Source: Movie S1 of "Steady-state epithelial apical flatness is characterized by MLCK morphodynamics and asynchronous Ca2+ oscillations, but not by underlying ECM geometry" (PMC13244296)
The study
The authors use confluent monolayers of MDCK cells (canine kidney epithelial line) to ask how a resting epithelium keeps its apical surface flat, testing the cytoskeleton, myosin II and its regulators, intracellular calcium and the shape of the underlying matrix.

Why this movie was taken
It is the live calcium recording of the monolayer, seen from above in a single panel; no drug or transgene is mentioned for it. Cells on glass-bottomed dishes were loaded with the ratiometric dye Fura-2 (excited at 340 and 380 nm, emission 510 nm; spinning-disk microscope, 40X objective). In the colour display red means high and green means low intracellular calcium. Images were taken every 300 ms; total duration is given as 30 min in the caption but 20 min in the methods. The file has 657 frames, about 182 distinct, so real time per frame is unsure. The caption mentions 2 µm scale bars; none, and no clock, is visible in the first and last frames.

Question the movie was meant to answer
Does intracellular calcium change over time in individual cells of an unperturbed confluent monolayer, and how does the timing compare between neighbouring cells?

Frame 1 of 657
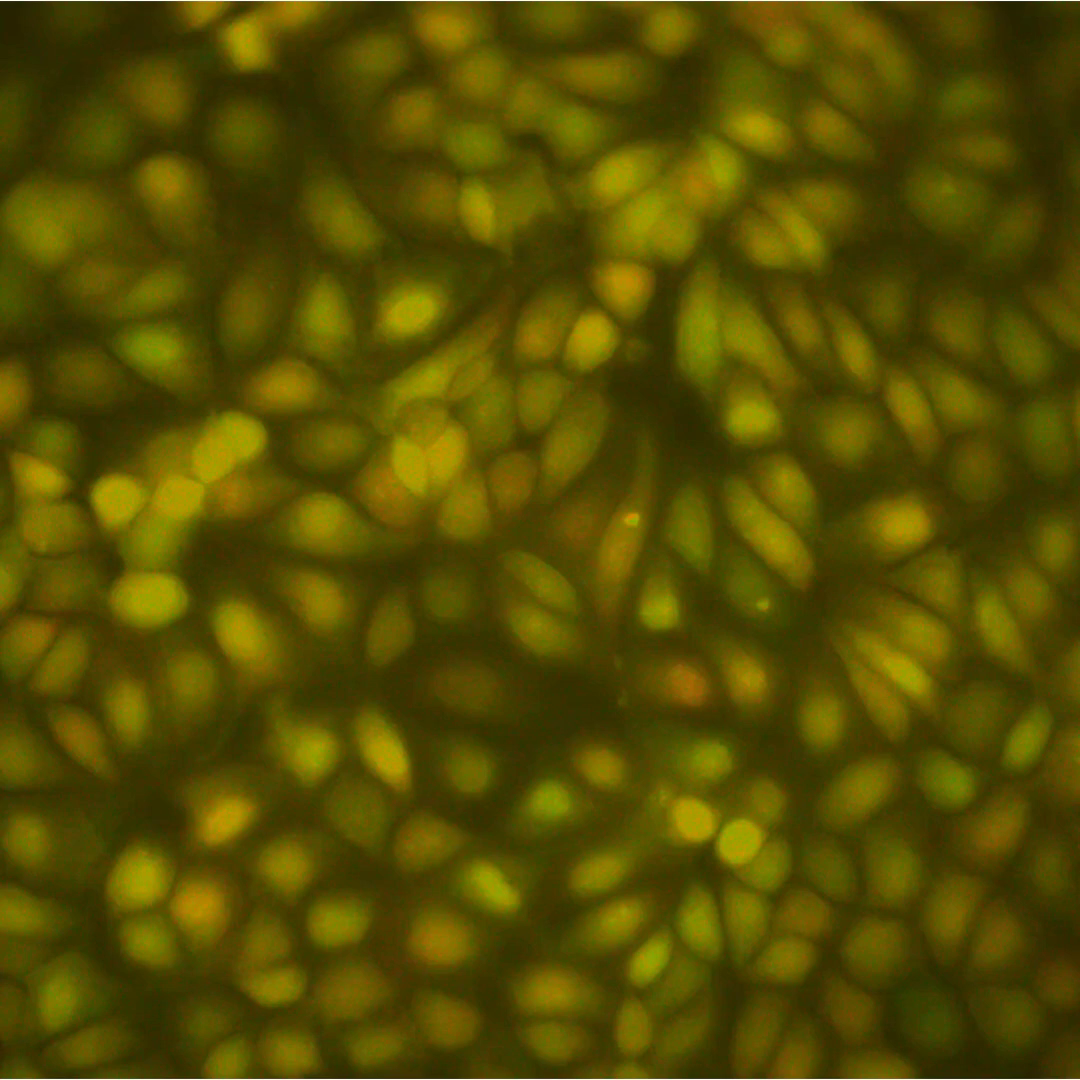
This MDCK monolayer is a sheet of kidney epithelial cells joined by adherens and tight junctions, with an actomyosin cortex under each apical membrane. In epithelial cells generally, pumps in the plasma membrane and endoplasmic reticulum hold cytosolic calcium near 100 nM. Brief release from the reticulum through IP3 receptors, or entry through membrane channels, can raise it several-fold within seconds. Calcium-calmodulin then activates myosin light-chain kinase, and so myosin II, which is one way a calcium rise could tense a cell's apex. Such rises can stay within one cell or pass to neighbours through gap junctions or released ATP. The recording asks which happens here without any stimulus.

At this first moment the cells are not at one common calcium level. Most have an intermediate Fura-2 balance, but scattered cells are shifted toward high calcium and others toward low, often side by side, with no obvious wave front or sheet-wide domain. This mosaic suggests that each cell sets its own level, though one frame cannot separate transient rises from stable differences. The brightest, rounded cells are not necessarily high in calcium: their overall brightness probably reflects more dye or greater thickness, and the dim areas may be thin or poorly loaded cells rather than gaps.

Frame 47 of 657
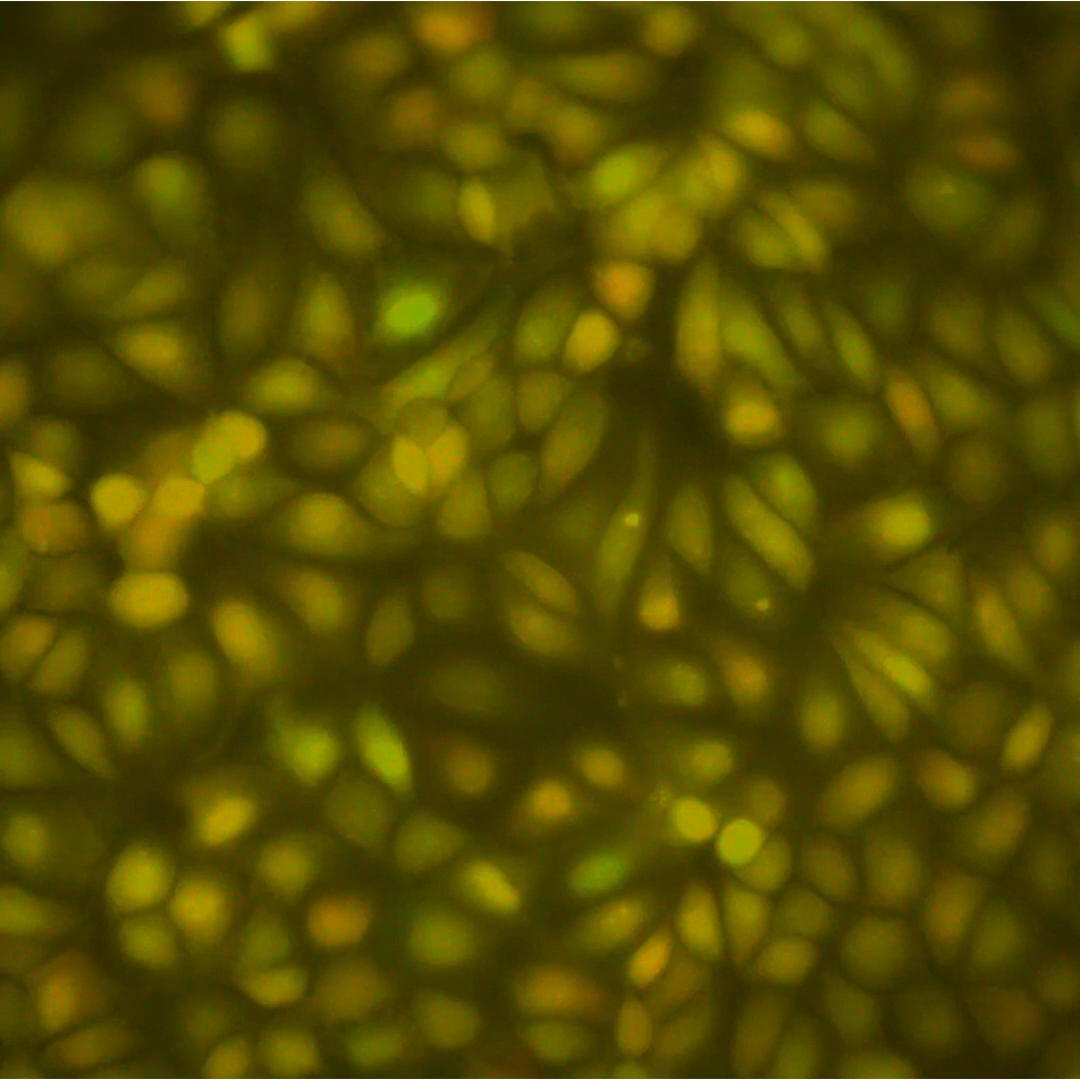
Individual cells are changing their cytosolic calcium without any stimulus, so at least part of the opening mosaic was a snapshot of fluctuating levels rather than fixed differences. One spread cell rose from an intermediate Fura-2 balance to high calcium in one recorded image, and in the next its displayed ratio was about a quarter below its starting level. Its neighbour toward the rounded cluster went the other way, from high to low and then partly back.

Opposite changes this close together argue against a single sheet-wide wave. Two touching rounded cells, however, dipped and recovered together, so some neighbours may share a signal, perhaps through gap junctions or a local messenger, or may match by chance.

The rises probably reflect store release or membrane entry, and the falls, clearance by SERCA and plasma-membrane pumps; Fura-2 cannot tell these apart. Nearly all cells switched at the same two steps, with each image held unchanged in between, so these are single samples and how long any level lasted cannot be read. Cell outlines barely moved, so no large contraction accompanied these changes, though apical height is not visible here.

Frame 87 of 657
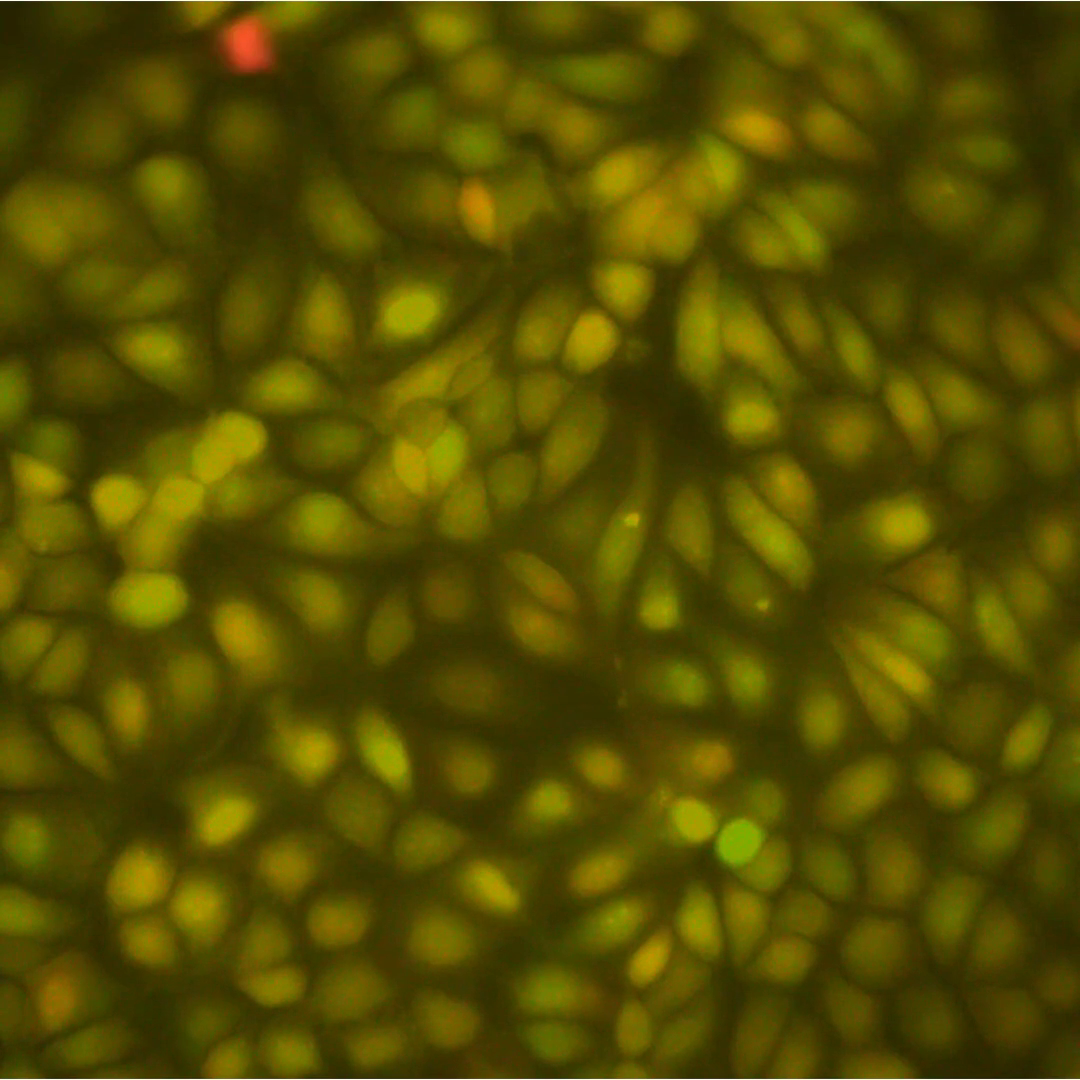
One cell near the monolayer's upper edge has gone to very high calcium, the strongest rise so far. It was at an intermediate level in one image and at about 2.6 times its usual displayed ratio in the next, while the cells around it show no matching rise. Massive store release or membrane entry could do this, as could a leaky membrane in a damaged cell. In other MDCK work, single cells in unstimulated confluent sheets also fire calcium transients (PMC10945702); here no ring of responding neighbours is visible.

Elsewhere, cells move both ways. One small cell fell to low calcium and then swung to high, and a rounded cell in the lower half dropped. In one touching pair, one cell rose as the other fell, and only the first returned to intermediate, so contact does not force a common level. Another rounded pair dipped and recovered together.

The changes fell at two moments because only two new images arrived. Unrelated cells changing at once in opposite directions therefore reflects sparse sampling, and finer timing between neighbours is uncertain.

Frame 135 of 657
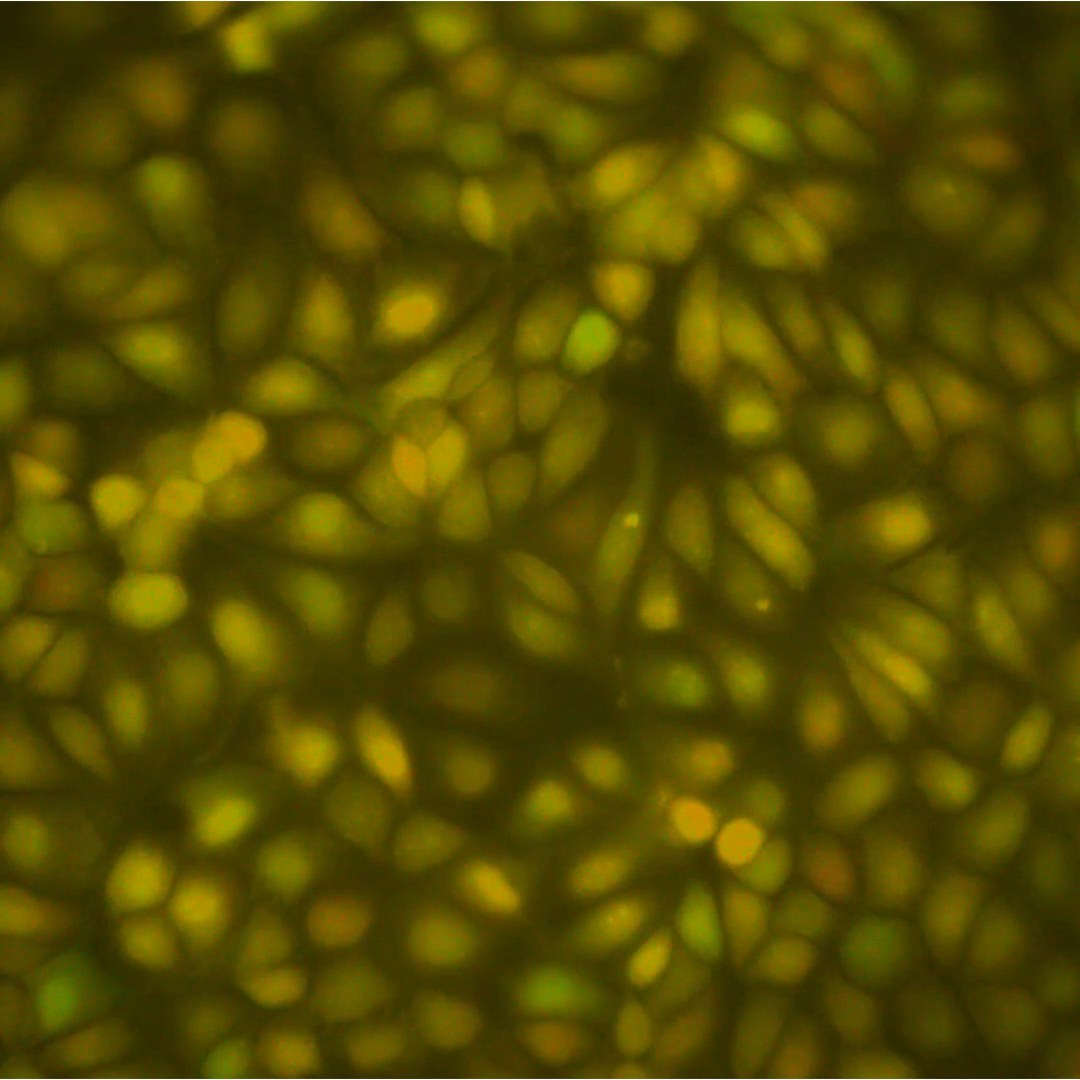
The cell near the upper edge has cleared its very large calcium load: it fell straight from very high to low, then settled slightly below intermediate. A cell with a lastingly leaky membrane could not do this, so the damage suggested earlier is now unlikely. A transient followed by strong pumping into the reticulum and out of the cell fits better. It kept its place and outline, with no extrusion or ring of responding neighbours.

A second strong transient ran in the upper middle of the sheet. A small cell there went from low to about 1.5 times its usual displayed ratio in one image, then straight back to low, while the small oval cell just below it fell from high as it rose. That succession could mean a messenger passed between them, or chance. Of two touching rounded cells, one dropped to low just as the other rose. The rounded pair in the lower half instead dipped and then rose to high together. Neighbours therefore match in some places and oppose in others, so coupling, if present, is probably local and weak.

Changes again fall at a few moments across the sheet, so sparse sampling still hides the true speed and order.

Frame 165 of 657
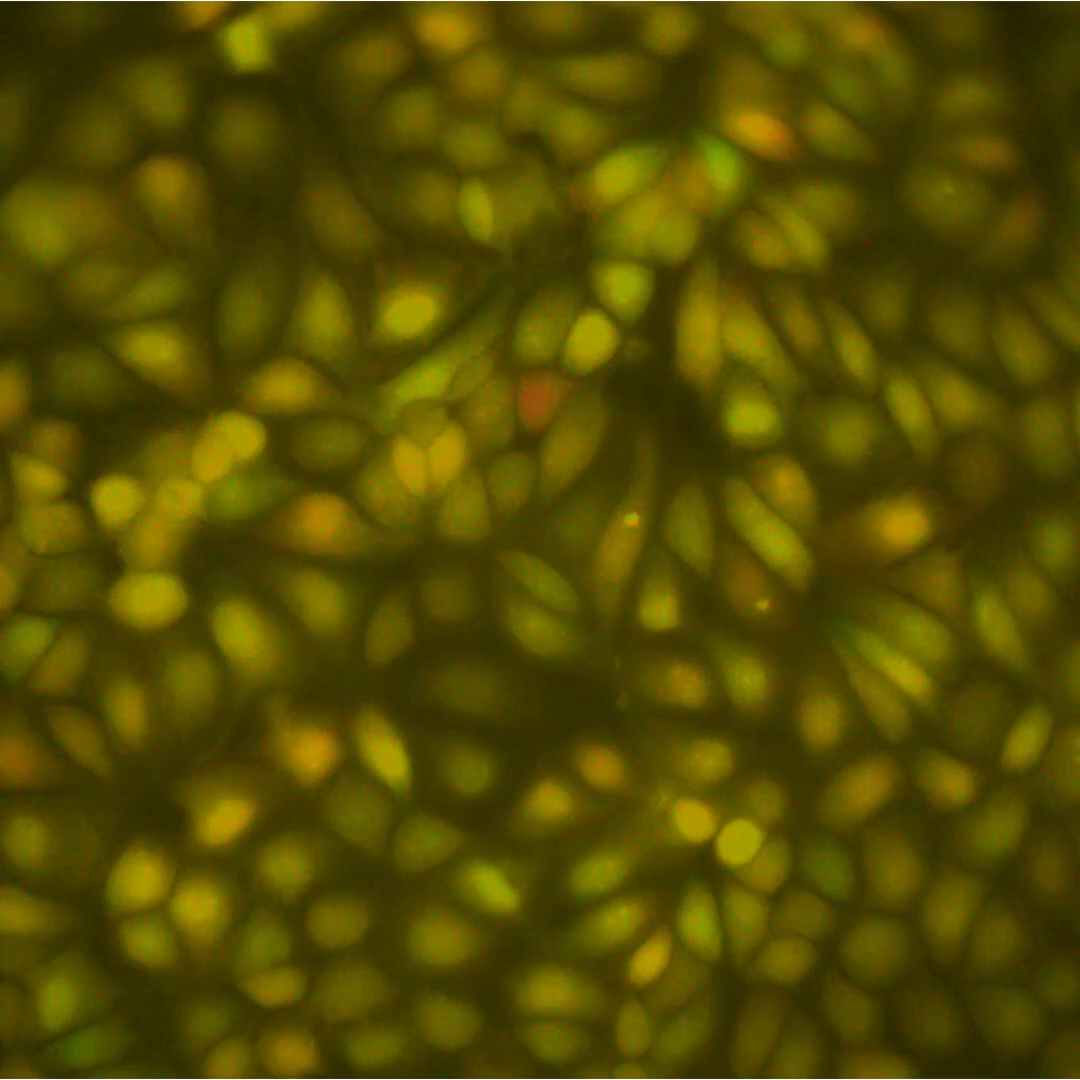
Large calcium rises appear in two more cells, one after the other, so strong transients recur in different parts of the sheet. A spread cell in the upper left went to about twice its usual displayed ratio, then returned to intermediate. By the time it had cleared, a small central cell some distance away had jumped to about 1.6 times its own level and was still high. The cells touching each of them did not follow, which argues against a spreading ATP or gap-junction wave. Probably each cell released its own stores or opened membrane channels.

The rounded pair in the lower half, which had risen together, now came down in separate steps, weakening the case for a shared signal. In the upper cluster, one cell slipped slightly low and then fell clearly low in the same image in which the cell beside it rose from low to high. These opposite changes coincided at this sampling, so neither can be said to have led.

Nearly all changes fell at two steps, and each image is held between them. Cell outlines stayed put.

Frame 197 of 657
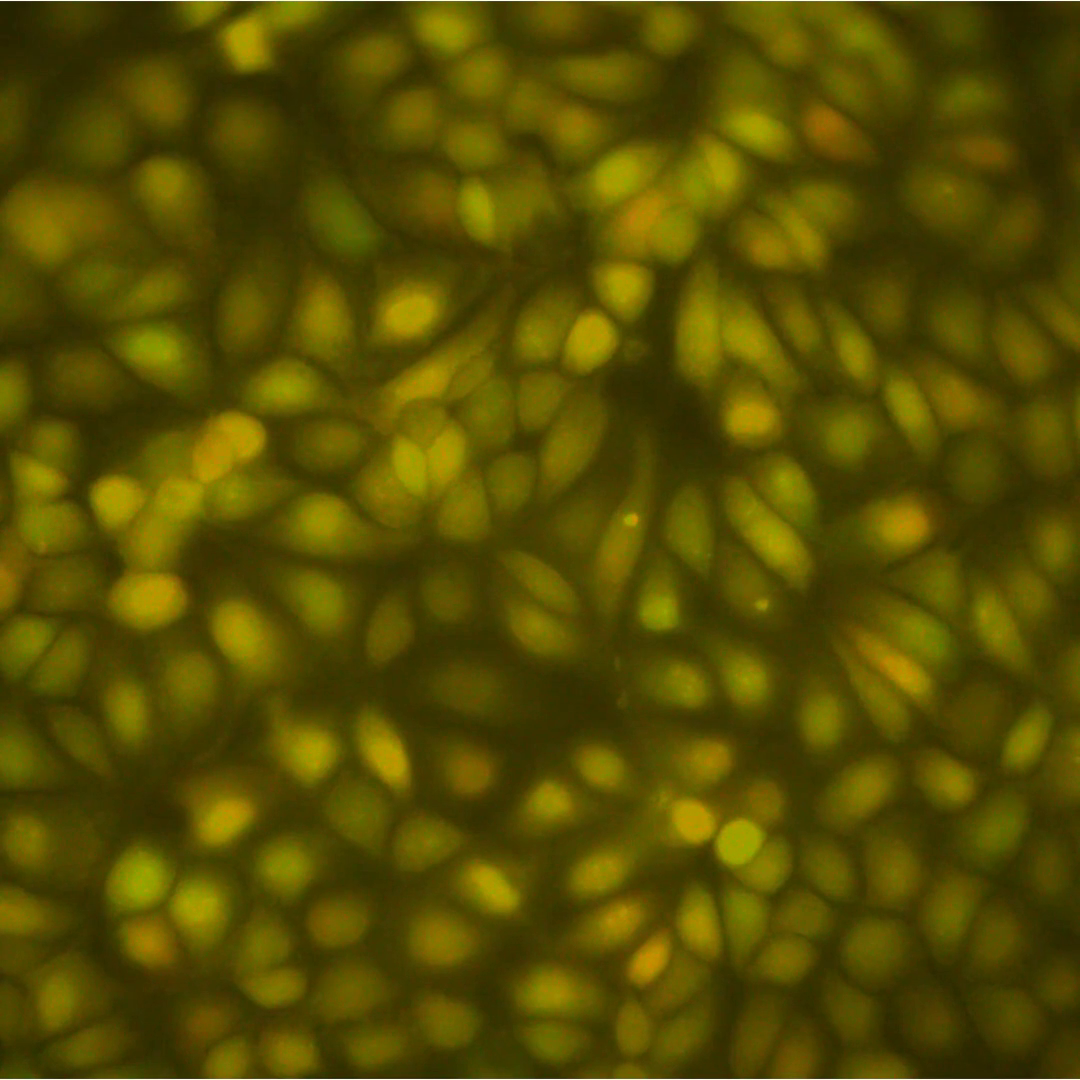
Strong calcium transients keep starting in new cells and clearing quickly. The small central cell that was very high has returned to slightly below intermediate, with its outline unchanged. As it cleared, an elongated cell near the left edge jumped to very high calcium, then also came down. The two are far apart, so a wave spreading between them is unlikely. Each large rise appears in only one distinct image, so the true peak may be shorter than the sampling interval.

Where cells touch, timing remains mixed. In the upper cluster, one cell climbed from low to high and fell back just as a nearby cell rose. That order could reflect a weak local signal through gap junctions, or chance. The rounded pair in the lower half fell low together, but only one then rebounded, so touching cells do not stay locked.

Probably each cell releases stored calcium or admits it through membrane channels at its own times, then pumps it away. Cell outlines stay put, so no large contraction follows these brief rises.

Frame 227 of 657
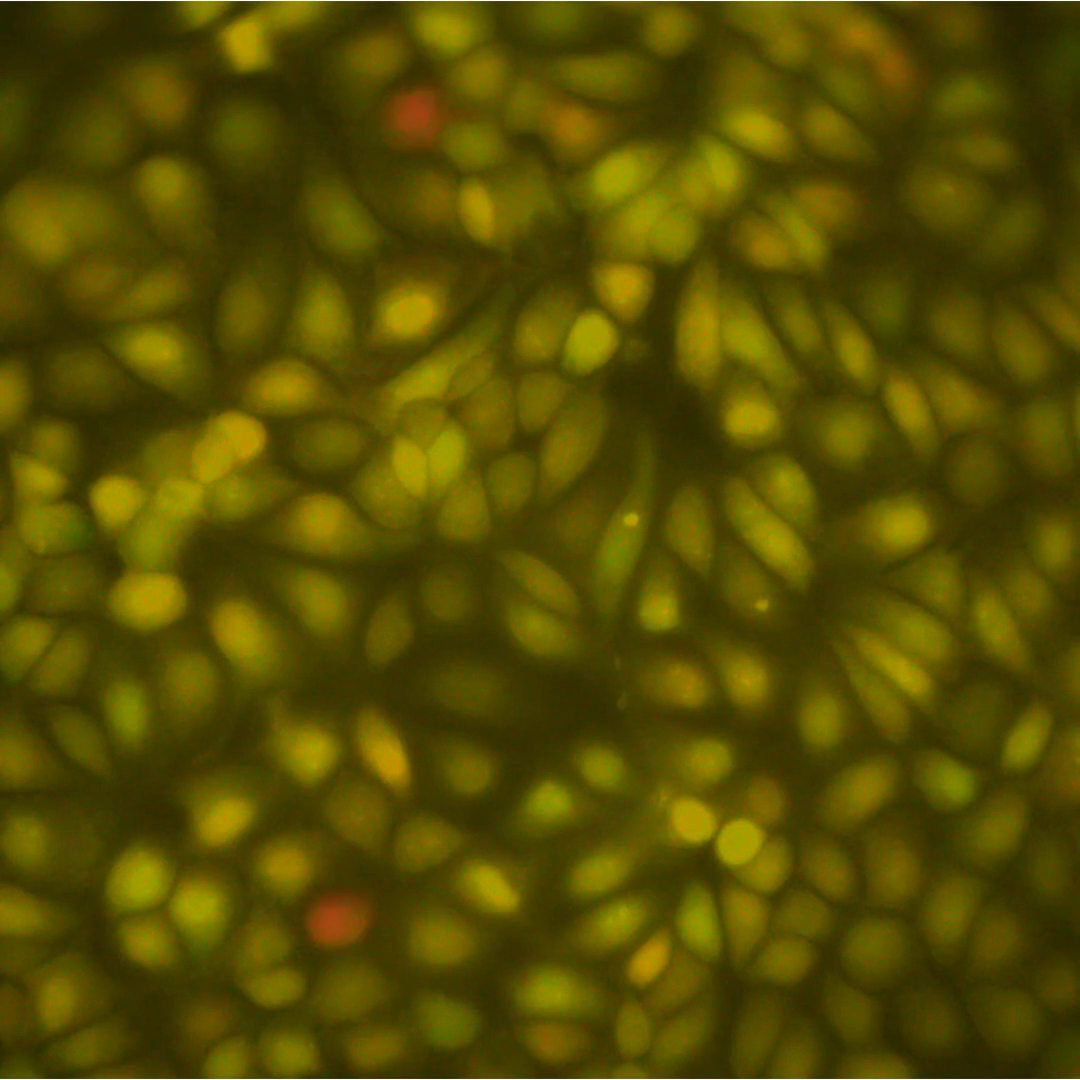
Two distant cells, one near the upper edge and one in the lower left, now have very high calcium in the same image, so strong transients can overlap in time without the cells touching. None of the cells between them or around them is comparably high, so chance overlap of independent events is more likely than a travelling wave. The lower cell first fell from slightly raised to low calcium and then jumped, whereas the upper one rose from an intermediate level. A preceding dip is therefore not a fixed part of the rise, which probably reflects a sudden opening of store or membrane channels.

The rounded pair in the lower half swapped levels: the high cell went low as its low partner went high, then both returned toward intermediate. Having dipped together earlier and now opposed each other, they probably share no steady signal. A rounded cell in the left cluster dropped and recovered while the cell touching it stayed high. Outlines remain unchanged, and the switches again fall at just two steps.

